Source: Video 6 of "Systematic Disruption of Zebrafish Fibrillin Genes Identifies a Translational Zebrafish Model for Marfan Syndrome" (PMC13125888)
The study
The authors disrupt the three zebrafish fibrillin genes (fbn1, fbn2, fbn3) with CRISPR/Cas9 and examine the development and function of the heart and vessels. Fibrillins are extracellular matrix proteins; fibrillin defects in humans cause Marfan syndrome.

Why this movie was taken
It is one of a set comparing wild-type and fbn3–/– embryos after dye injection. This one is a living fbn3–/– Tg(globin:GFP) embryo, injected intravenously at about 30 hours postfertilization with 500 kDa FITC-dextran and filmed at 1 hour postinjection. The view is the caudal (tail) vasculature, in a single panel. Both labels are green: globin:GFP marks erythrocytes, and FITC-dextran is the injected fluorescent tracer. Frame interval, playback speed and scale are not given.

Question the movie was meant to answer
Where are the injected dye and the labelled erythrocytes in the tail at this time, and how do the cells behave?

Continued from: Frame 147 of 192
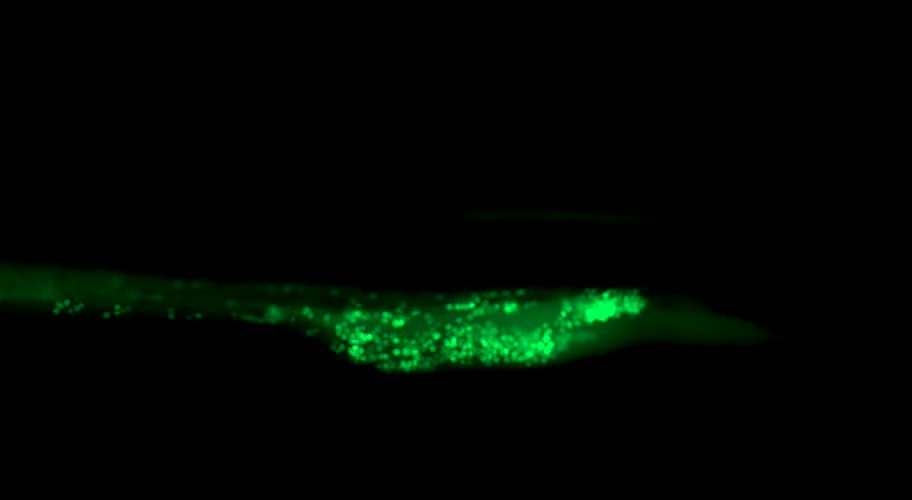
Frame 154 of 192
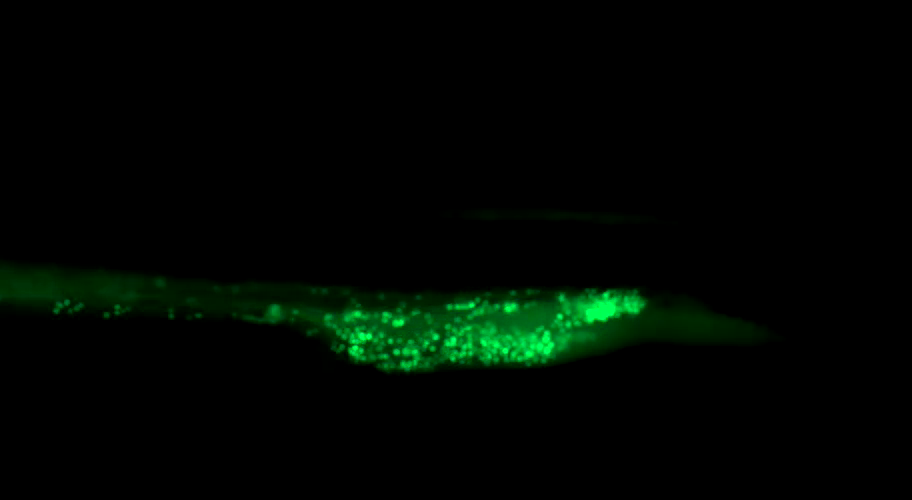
The caudal artery is again delivering erythrocytes to the ventral turn at the border of the dense mass. The leading cell of the spaced string runs along the dorsal edge, then bends down and slows as it meets cells there. The next closes on it until their signals merge, while two cells farther back keep advancing. This queueing is expected where a narrow, fast artery opens into a wider, slower space.

Below the turn, a bright cell from an earlier group continues ventrally and trunkward, with others ahead of it entering the tip-end edge of the crowd. The flow is therefore continuous from artery to crowd, and these erythrocytes are not simply trapped at the turn. Erythrocytes at the trunk-side margin also shift toward the trunk, consistent with continued venous drainage.

The dense mass just beyond the bend does not move or gain cells. It is bypassed, perhaps in a closed vessel end or outside the vessels. The diffuse glow does not visibly spread.

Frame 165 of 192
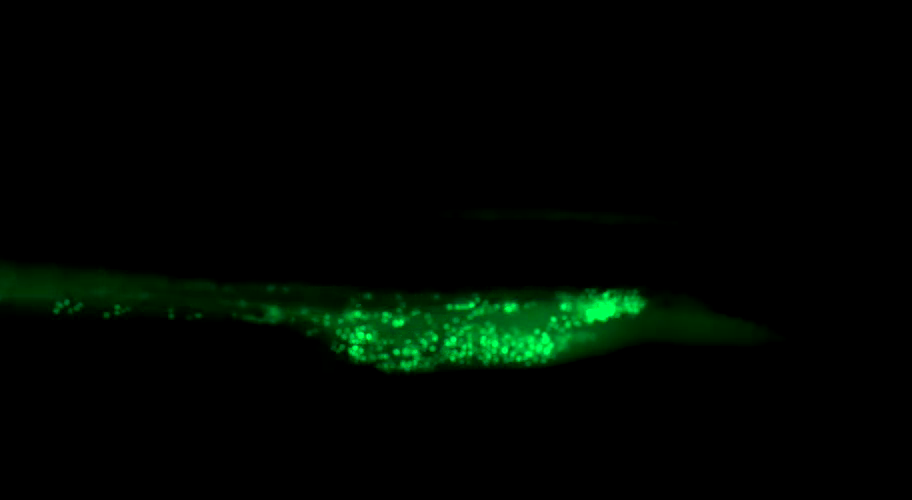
The heart speeds up the whole arterial stream, while venous drainage runs on at an even pace. In the caudal artery, two erythrocytes close up, overlap as one brighter spot above the faint ventral column, and pass tailward without visibly entering it. The cells ahead nearly double their speed over the interval and the pair quickens too, so the change is shared along the vessel. An erythrocyte in the caudal vein hardly changes pace over the same frames. Uneven sampling would affect both vessels, so a heartbeat-driven pulse, damped before it reaches the vein, is the likelier cause. Another pair approaches from the trunk, so sparse delivery continues.

The caudal vein continues to receive individual erythrocytes. One separates from a bright neighbour and travels trunkward, a fainter cell follows slightly more ventrally, and another edges out of the first ventral cluster, while the neighbour stays fixed. At the bend, newly arrived arterial cells sink toward the crowd behind earlier ones. The diffuse glow does not visibly spread.

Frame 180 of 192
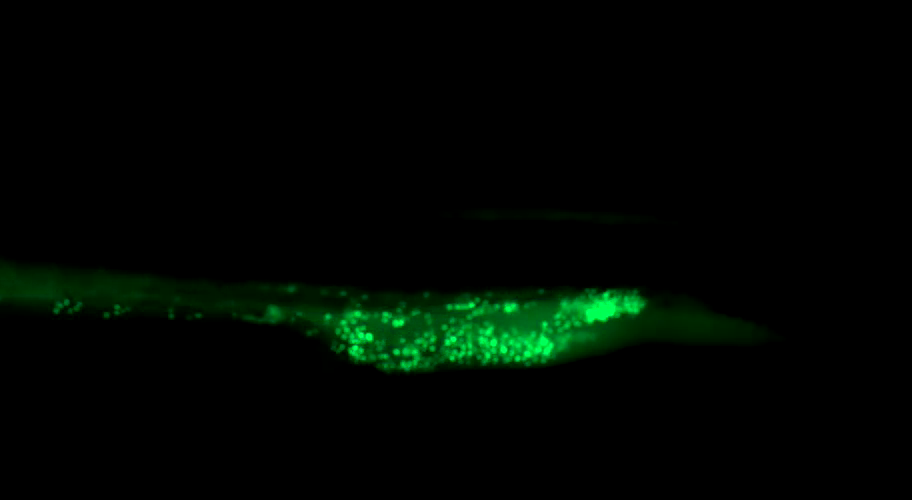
The caudal vein drains erythrocytes through a curved channel that reaches into the first ventral cluster. One erythrocyte separates from the cluster's dorsal side, moves up and trunkward between stationary cells, and gains speed as it nears the exit, with another appearing behind it. Ahead of them, one cell slips ventrally past the fixed neighbour and dims as it heads trunkward, while the next creeps up until its signal merges with that neighbour. This orderly succession fits a slow venous channel, widest in the swelling and narrowing toward the vein. Fewer cells now fill its middle stretch, so release from the crowd is uneven. The bright cells beneath stay fixed, so they may be lodged in side channels or extravasated.

In the caudal artery, a pair passes over the faint ventral column with nearly constant spacing, and two more cells follow. This pair shows no dispersal, so unequal speeds do not separate every group. At the bend, arterial cells keep sinking into the crowd. The diffuse glow does not visibly spread.

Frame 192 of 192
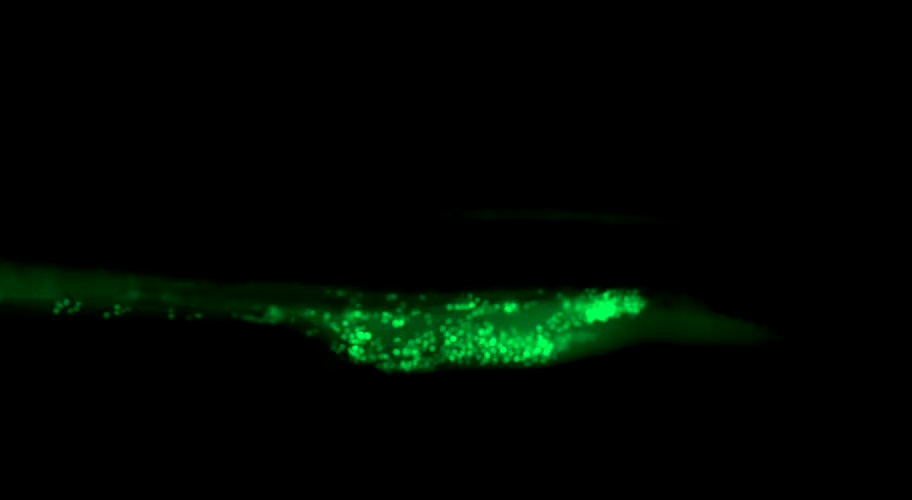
The caudal vein keeps draining the first ventral cluster past an erythrocyte that stays lodged. A faint cell slips trunkward past that bright neighbour; a brighter cell then overlaps it and moves on, leaving the neighbour at its usual place and brightness, and two cells soon separate farther along the vein. Moving cells thus pass in front of, behind or beside a fixed one. More cells from the cluster's dorsal side creep toward the same exit.

The caudal artery still carries sparse erythrocytes tailward past the faint column, slowing a little together toward the end, and cells continue to turn down at the bend.

The swelling ends the movie as two populations. The ventral crowd has largely rearranged, because its cells slowly cross from bend to exit, which makes a dilated venous space its likeliest setting. The dense mass, dorsal file and ventral-most cells are still where they began, so their containment remains unresolved without an endothelial marker. The glow shows no visible spread, so dextran leakage, if any, had largely occurred before filming.

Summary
In this roughly 31-hour fbn3–/– tail, the heart sustains a complete but cell-poor circulation through a swollen ventral space. Throughout frames 1–192, erythrocytes run tailward along the probable caudal artery, usually widely spaced, with a denser file at frame 120. They turn ventrally beside the dense mass (frames 66–86 and 147–165), slow roughly tenfold, and creep into the ventral crowd. The crowd rearranges slowly. Cells leave it through a channel across the first ventral cluster and speed up again in the probable caudal vein, returning trunkward from the start of the movie.

Other erythrocytes stay outside this path. The dense mass, the dorsal file, the ventral-most cells of the first cluster and one cell beside the venous exit hold their places throughout, and so do nearly all the scattered trunk-side cells.

Arterial cells speed up and slow together about every 16 frames, which fits the heartbeat, though the frame interval is unknown. Separate jumps every 23–24 frames, shared by artery and vein, come from missing images.

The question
The movie answers largely for erythrocytes. Most lie in the swelling, but as two populations: a ventral crowd in slow transit from artery to vein, and fixed cells beside it (frames 1, 66, 120, 192). The moving crowd's continuity with both vessels makes a dilated, poorly subdivided venous lumen its likeliest setting. In another zebrafish mutant, vessels of the caudal plexus fuse into large sacs and venous blood flows very slowly [PMC8564058]. The fixed cells may be trapped in unperfused vessel space or extravasated.

Dextran location is only partly resolved, because it shares its signal with globin:GFP. The arterial plasma is barely brighter than its surroundings, while diffuse glow is strong around the pooled cells and extends, without visible moving cells, along the ventral edge beyond the bend. Tracer retained or leaked there would fit; scattered light and tissue background remain alternatives. In a companion movie of the set, whose genotype is not labelled in the frames, bright signal outlines artery and vein clearly. The glow here does not spread, so no leakage is seen in progress, and a link to fbn3 loss needs the identified wild-type control.

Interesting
1. Blood slows sharply at the bend and regains speed at the exit. A large rise in vessel cross-section would do this; packed cells may add resistance. I am confident of the speed change and moderately of the cause. Confocal imaging of a kdrl:mCherry line would measure the lumen directly.

2. Fixed erythrocytes lie immediately beside flowing ones. They may be clotted, trapped in closed channels or extravasated. Their immobility is clear; the cause is not. Endothelial, thrombocyte or fibrin labelling would separate these.

3. Circulating plasma looks poor in tracer while glow is strong around the swelling. Dextran may have left the circulation or been retained in slow blood; poor loading or light scatter could mimic this. Confidence is low. Red dextran filmed from injection onward, in both genotypes, would show when and where it goes.

